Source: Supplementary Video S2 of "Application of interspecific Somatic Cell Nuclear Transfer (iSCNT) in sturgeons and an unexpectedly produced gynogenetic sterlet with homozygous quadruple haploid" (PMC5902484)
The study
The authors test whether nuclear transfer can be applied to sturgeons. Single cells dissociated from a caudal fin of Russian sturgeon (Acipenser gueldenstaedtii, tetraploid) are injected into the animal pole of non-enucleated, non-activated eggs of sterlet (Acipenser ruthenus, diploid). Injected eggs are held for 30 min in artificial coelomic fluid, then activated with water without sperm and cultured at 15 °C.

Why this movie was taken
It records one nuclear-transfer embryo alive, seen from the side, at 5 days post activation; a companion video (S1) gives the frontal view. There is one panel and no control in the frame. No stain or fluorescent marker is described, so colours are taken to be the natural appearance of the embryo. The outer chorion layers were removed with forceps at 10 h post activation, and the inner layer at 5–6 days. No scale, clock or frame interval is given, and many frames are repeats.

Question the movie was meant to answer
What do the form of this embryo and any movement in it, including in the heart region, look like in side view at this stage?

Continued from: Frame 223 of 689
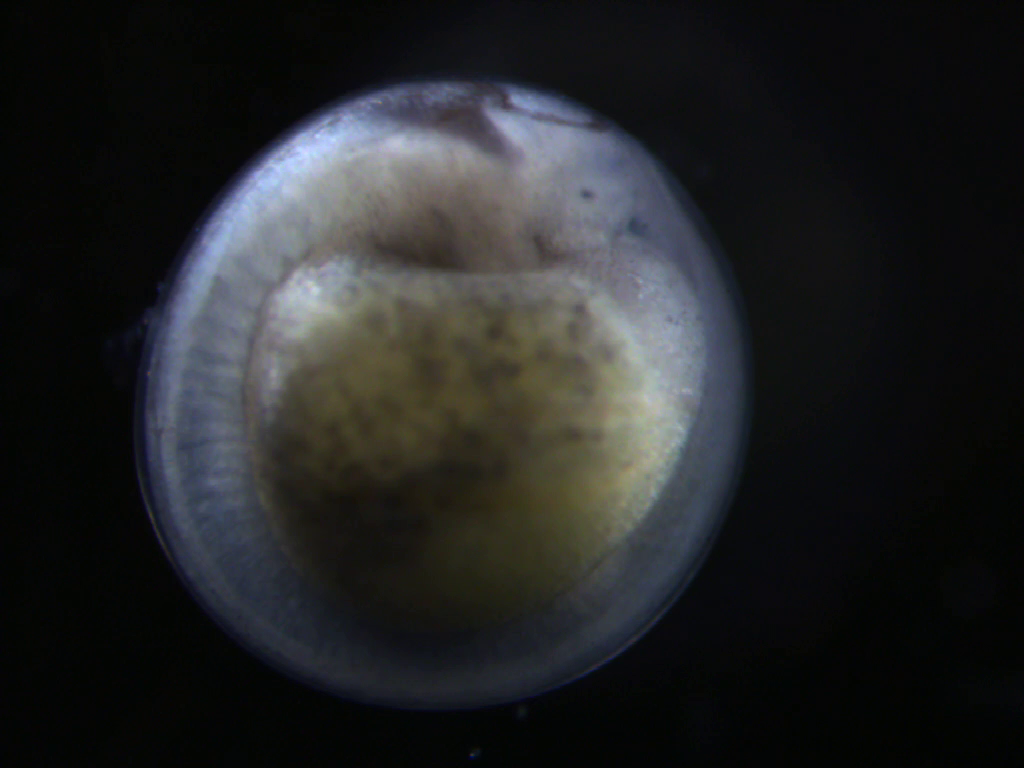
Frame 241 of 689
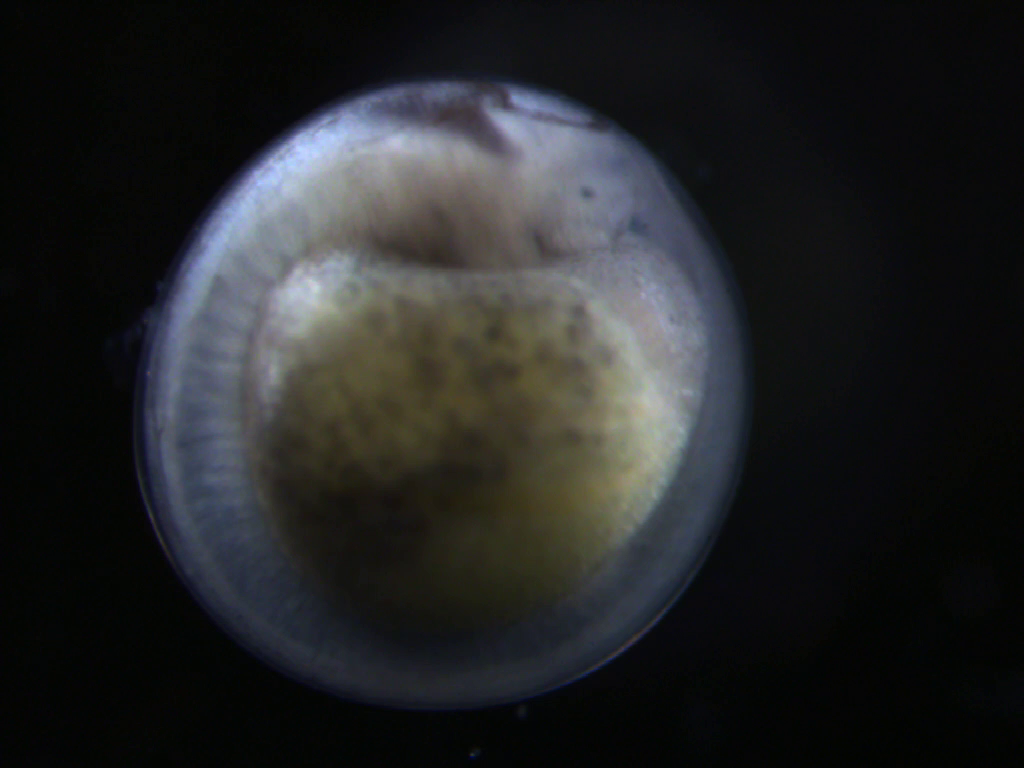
The heart region makes the step predicted in the last note, which strengthens the reading of a repeating heartbeat. The flushed patch in the corner between head and yolk has faded, and the wall there is paler and more rounded. A pinkish, translucent flush now lies lower, along the front of the yolk. The trunk shows no twitch, so it is not driving this.

The focus has also sunk below the skin: pigment specks over the head and back blur, while deeper bands, probably muscle segments, show in the front trunk. The flush remains visible as the skin blurs, so it probably lies beneath the skin, in the heart or its surrounding fluid, and not in the surface itself.

The low flush has now followed all three pale states, in step with the roughly 90-frame spacing, as cardiac muscle paced by its own cells would make it do. Probably one part of the heart is filling, or being pushed toward the surface, near the yolk while the part under the head changes shape. The movie does not resolve the heart's wall, so which part is contracting remains a guess.

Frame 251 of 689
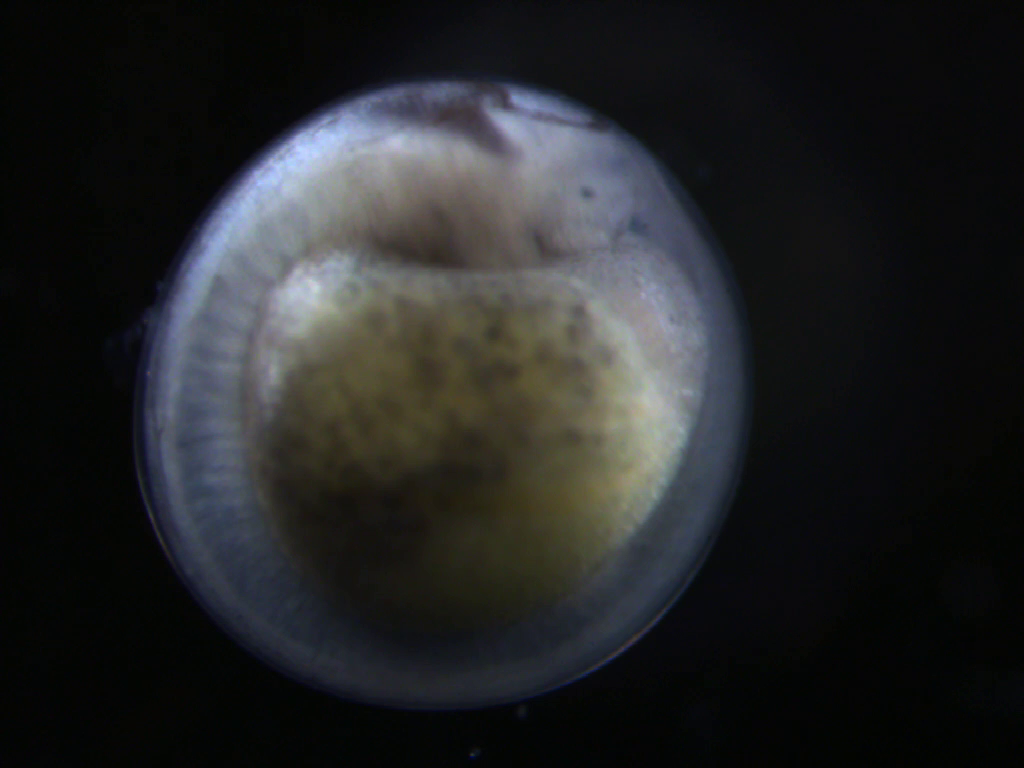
The embryo gives no new information over this interval, because one view is repeated. Its heart region keeps the form it had just taken, with the flush low along the front of the yolk and the wall beneath the head pale and rounded.

All three forms of the chamber have now seemed to hold in the same way, so no one form stands out as the heart's resting phase. Cardiac muscle in a beating heart would normally pass through contraction and filling without stopping at each step; these stops belong to the recording and not to the heart. The order of the states therefore remains the evidence for a heartbeat, and how long each lasts says nothing. If the cycle continues, the flush should next reach up to the corner beneath the head.

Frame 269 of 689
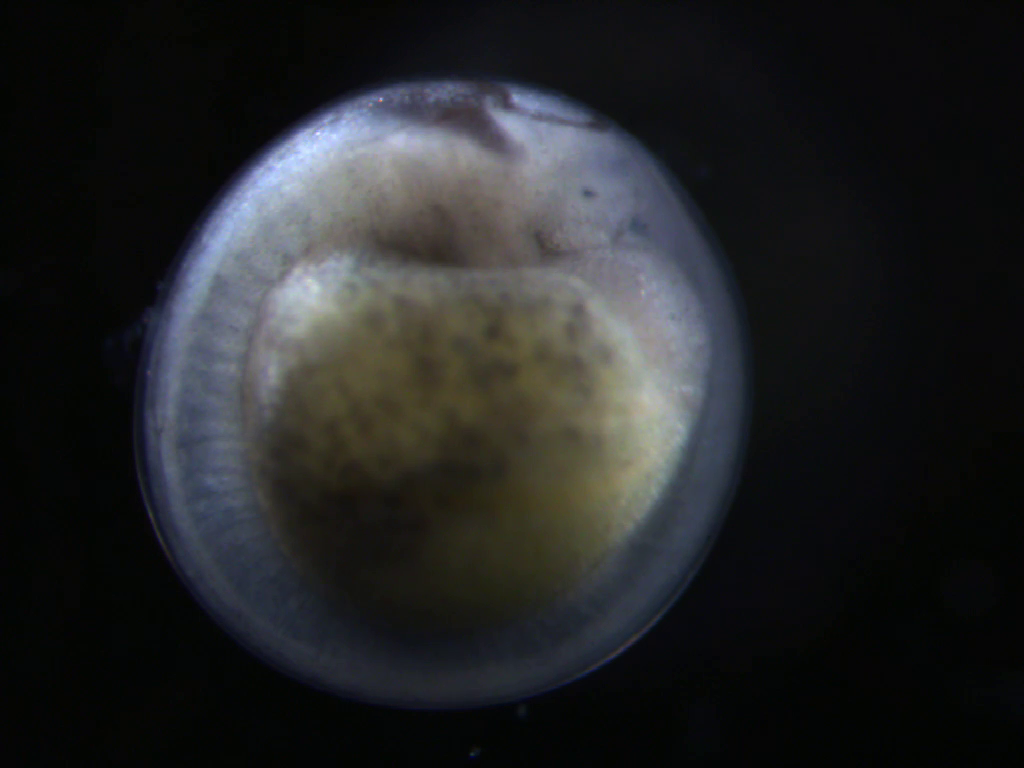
The heart region takes its expected next step, a third repeat of the headward spread. The flush along the front of the yolk now extends up beneath the head, where the pale, rounded wall has become more translucent, to about the same degree as at frames 109 and 195. That fits heart muscle again shifting blood or pericardial fluid, possibly headward. The focus is moving at the same time, but a focus change alone would not be expected to reproduce the same form at the expected step.

The focus returns toward the skin: the fine dark specks and bright points over the trunk and back, which had blurred, reappear, while the deeper banding of the front trunk fades. The specks are probably pigment granules in epidermal cells; sturgeon embryos inherit such pigment from the egg, so they would say nothing about the donor genome. The embryo's image shifts by well under one per cent of its width with the refocusing, so the trunk has neither visibly twitched nor lost its somites.

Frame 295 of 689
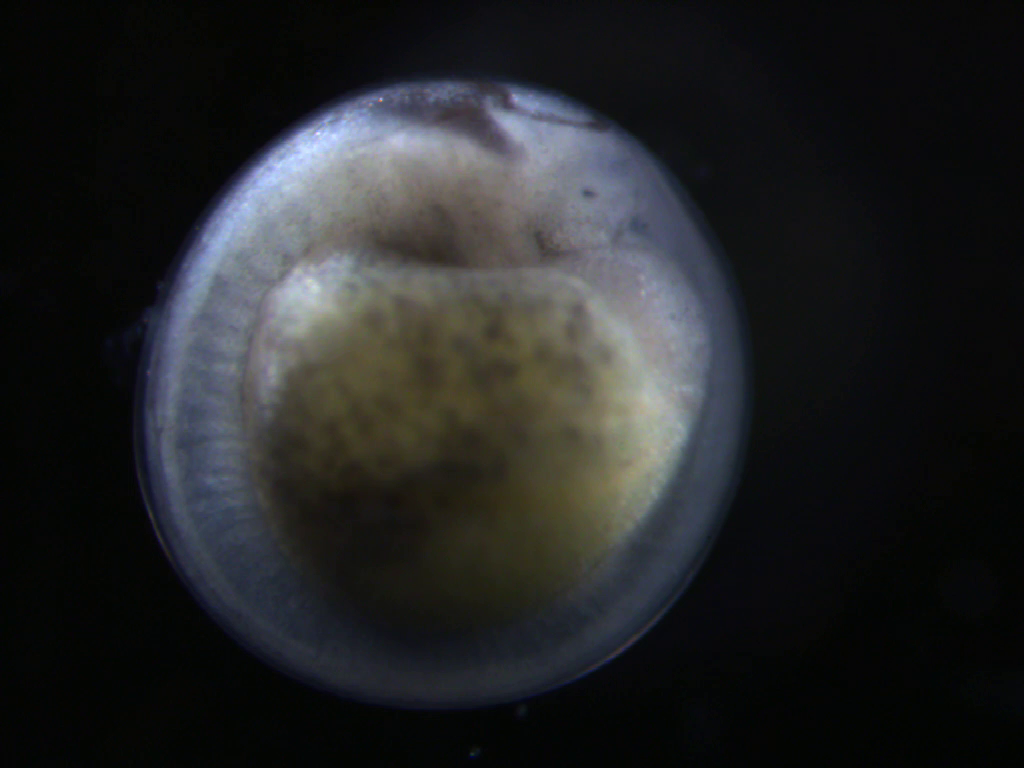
The embryo gives no new information over this interval, because the last view is repeated. The heart region still shows the flush running from beneath the head down along the front of the yolk, and the somites, eye spot, skin pigment and yolk are unchanged. A repeated view cannot show whether heart or trunk muscle was active, so this stillness is neither a cardiac pause nor evidence against a heartbeat.

The pale, fuller state was noted at frames 29, 119 and 209, so the same spacing would bring it back at about frame 299. If cardiac muscle is cycling as before, the flush should then shrink into the corner between head and yolk.

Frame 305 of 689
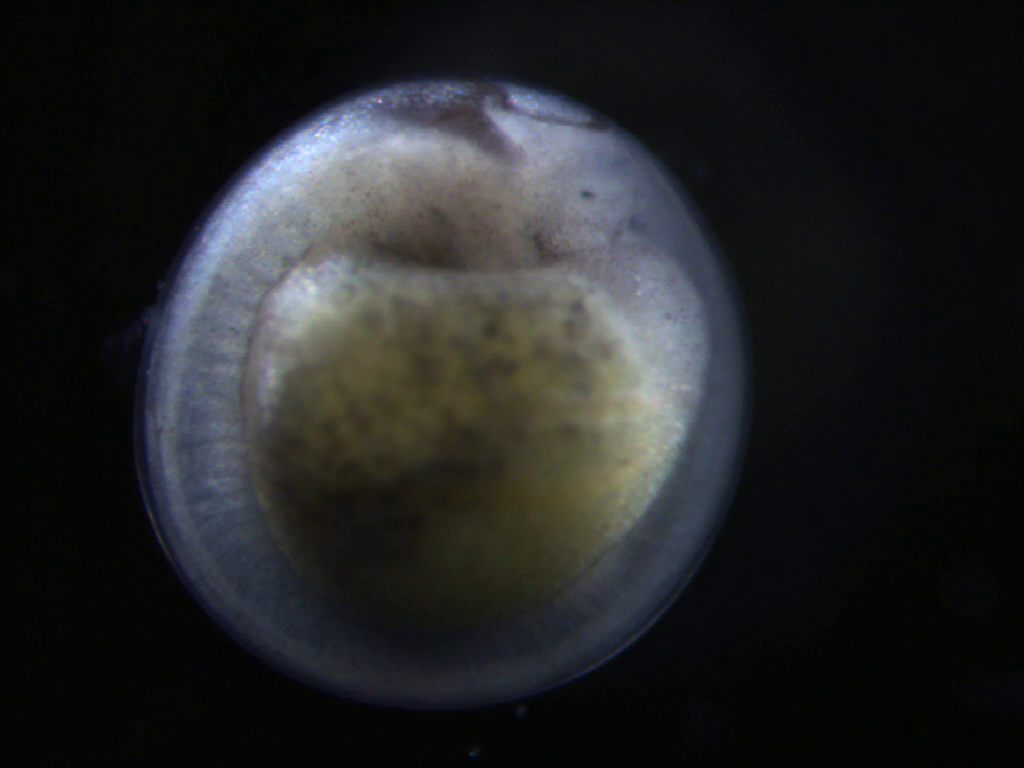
The heart region returns to its paler, fuller state almost exactly when expected, which strongly supports a rhythmic heartbeat. The flush beside the yolk has gone, leaving only a translucent patch in the corner beneath the head, while the chamber wall along the yolk has whitened. The switch is done by frame 300; the eye spot, somites and body outline show no twitch.

This is the fourth return, after frames 29, 119 and 209, so the spacing is still about 90 frames. The cycle has now continued while the focus sank below the skin and came back, so looped footage is not the explanation: the round just finished had blurred skin pigment that was sharp in the first two. That pigment sharpens again here, and refocusing may add a little to the tint change, but it would not explain the timing or the loss of flush in this chamber alone.

Probably self-paced heart muscle is again moving blood or pericardial fluid away from the yolk-side wall. Whether this is contraction or filling remains unresolved.

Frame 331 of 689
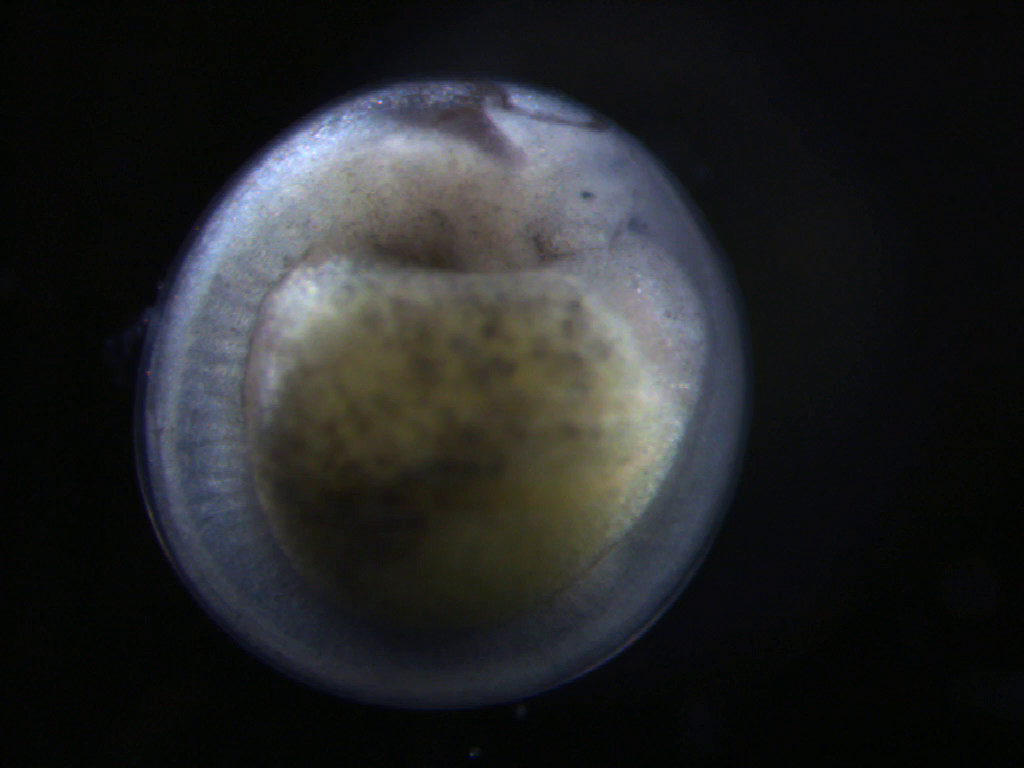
The heart region moves from its pale, fuller state to the low-flush state, repeating this step for a fourth time and so supporting a rhythmic heartbeat. The translucent patch in the corner beneath the head has become paler and more rounded, while a pinkish flush has returned along the front of the yolk. The eye spot, somites and body outline stay in place, so trunk muscle is not driving the change. Skin pigment looks slightly sharper, but a small focus shift would not readily make neighbouring parts of the chamber change in opposite ways.

That opposite change suggests that something moves within the chamber. Blood may be collecting near the yolk-side inflow as the heart fills there, or the heart tube itself may be swinging toward the yolk-side wall as it contracts. Neither blood cells nor the heart's wall are resolved, so the movie cannot yet separate these, and circulation remains unproven.

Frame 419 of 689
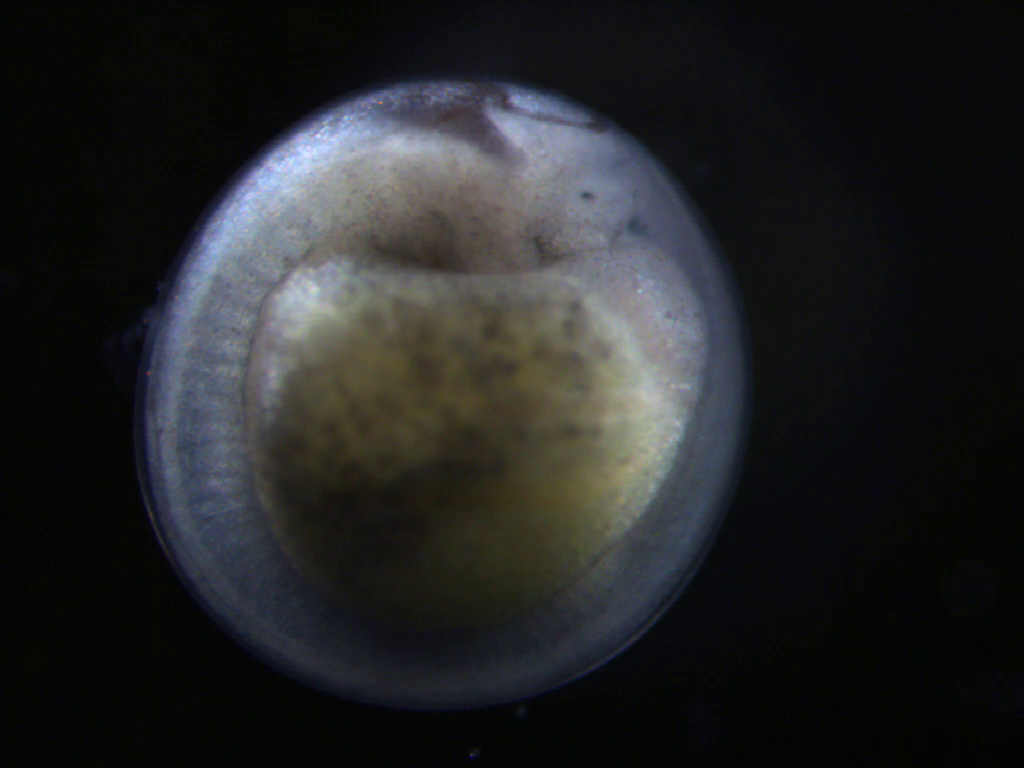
The heart region completes another full cycle in the same order, so its muscle is very probably still beating rhythmically. The flush low along the front of the yolk reaches up beneath the head by frame 375. By frame 390 it has shrunk to the corner between head and yolk while the yolk-side wall pales, and by frame 419 it is low again, about 90 frames after the last time. The focus is steady through this round, so the headward step seen during refocusing at frame 269 now has a clean repeat.

The order suggests that filling or contraction passes from the yolk-side inflow toward the head, as in other fish embryos. But only about three distinct views appear per cycle, and sparse sampling of a faster beat could reverse the apparent direction. The trunk shows no twitch, so the heart is cycling independently of the trunk muscle.

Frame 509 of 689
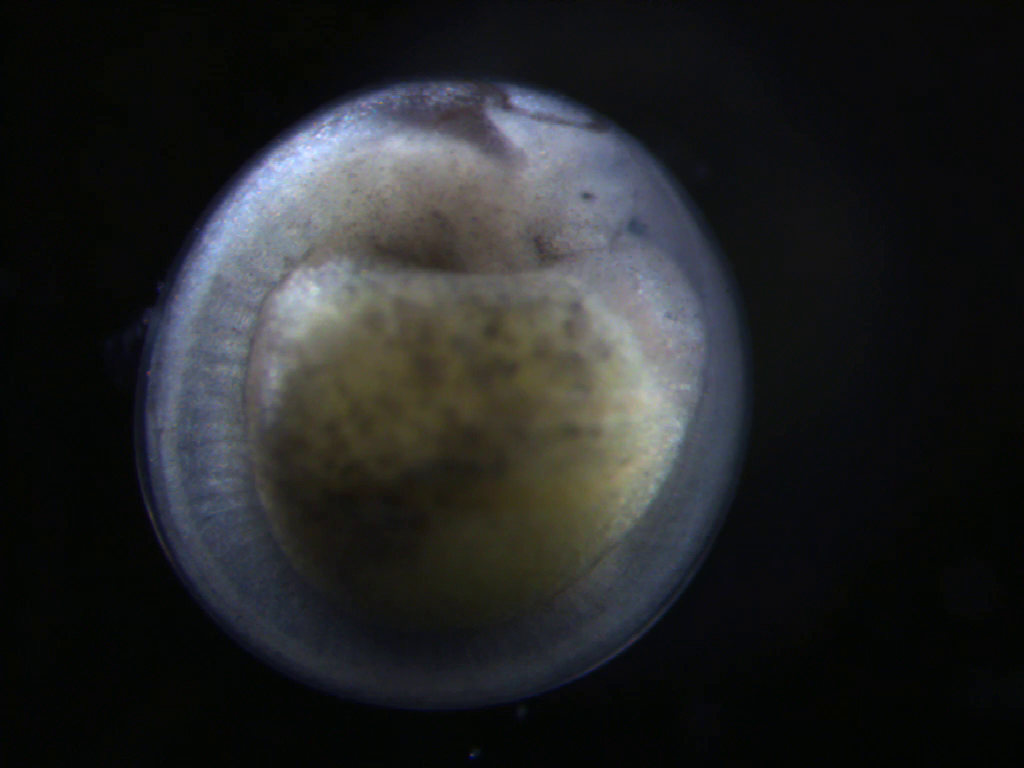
The heart region runs through one more full cycle and ends where it began, so the heart muscle is very probably still beating steadily. The low flush beside the yolk persists at first, reaches up beneath the head by frame 464, and has shrunk to the corner between head and yolk by frame 479, as the yolk-side wall pales. By frame 509 the wall beneath the head is pale and rounded again and the flush is low, once more about 90 frames after its last return.

The unchanged order and spacing suggest one pacemaker region driving coordinated heart muscle, since uncoordinated twitching would vary from cycle to cycle. The chamber regains nearly the same form each time, so there is no sign of fluid building up or of the beat failing during this short recording. The trunk still shows no twitch. A working heart shows that cardiac muscle has differentiated, but not whether donor or egg genes built it, and circulation remains unseen.

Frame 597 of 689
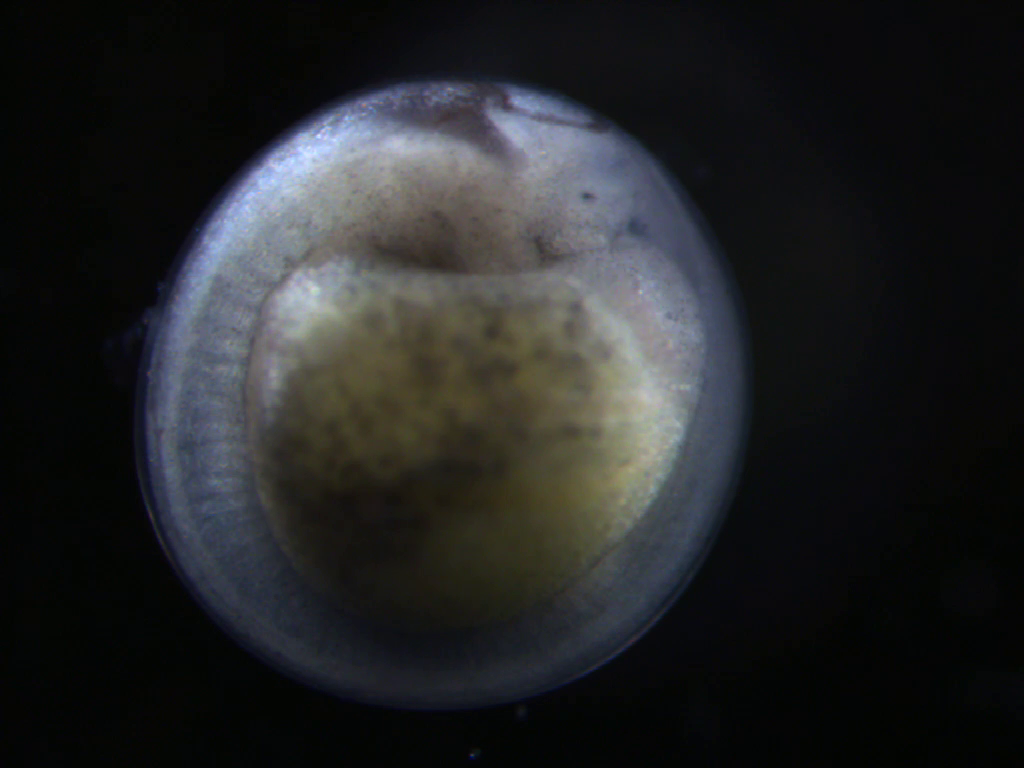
The heart region completes another cycle in the same order, so cardiac muscle is very probably still beating without obvious weakening. The flush beside the yolk spreads up beneath the head by frame 553. By frame 568 it has shrunk to a patch in the corner between head and yolk as the yolk-side wall pales, and by frame 597 it is low again, about 90 frames after its last return. The headward form now carries a slightly paler outer wall than it did in the early rounds, as if each view catches the beat a little later than before; that is what a steady beat, not locked to the timing of the views, would do, and it argues against a replay.

I would soften my last note: a constant order fits a single pacemaker region, but too few states are seen per cycle to show how excitation spreads. Probably the heart is shifting its own wall, blood or fluid beneath the thin covering. The eye spot, body outline and trunk stay still, so the trunk muscle again shows no twitch, and circulation remains unseen.

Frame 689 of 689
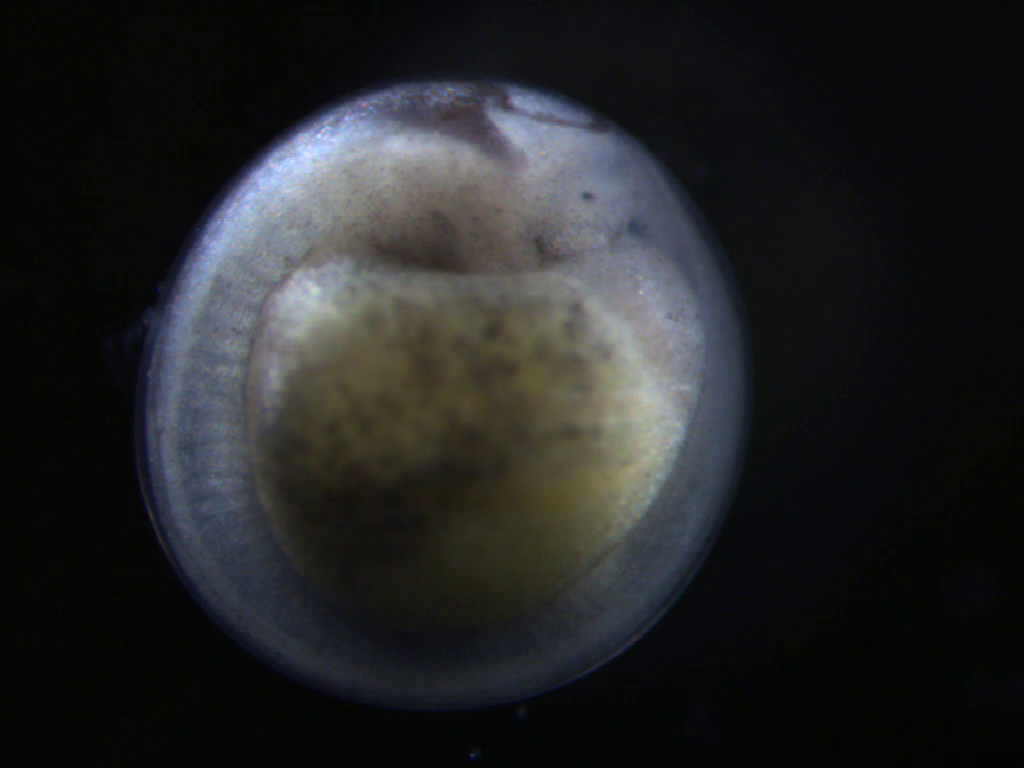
The heart region goes through one more cycle in the same order, so cardiac muscle very probably keeps beating to the end of the recording. The flush low along the front of the yolk persists at first and spreads up beneath the head by frame 643. By frame 658 it has shrunk toward the corner between head and yolk as the yolk-side wall pales, and by frame 689 it is low again beneath a pale, rounded wall, about 90 frames after its last return. This last pale phase is less full than earlier ones. That could mean a weaker beat, but the three forms have been drifting together through the movie, so the view probably catches the same beat at a slightly later moment.

Underneath, the heart is probably alternately filling and contracting, shifting its own wall, blood or pericardial fluid, but these are still not resolved separately. The trunk and eye spot stay in place, so the only sustained movement is in the heart region and the edge of yolk it nudges. This embryo has therefore built a segmented body and, very probably, a working heart. The movie cannot show circulation, absolute heart rate, or whether the fin-cell nucleus contributed.

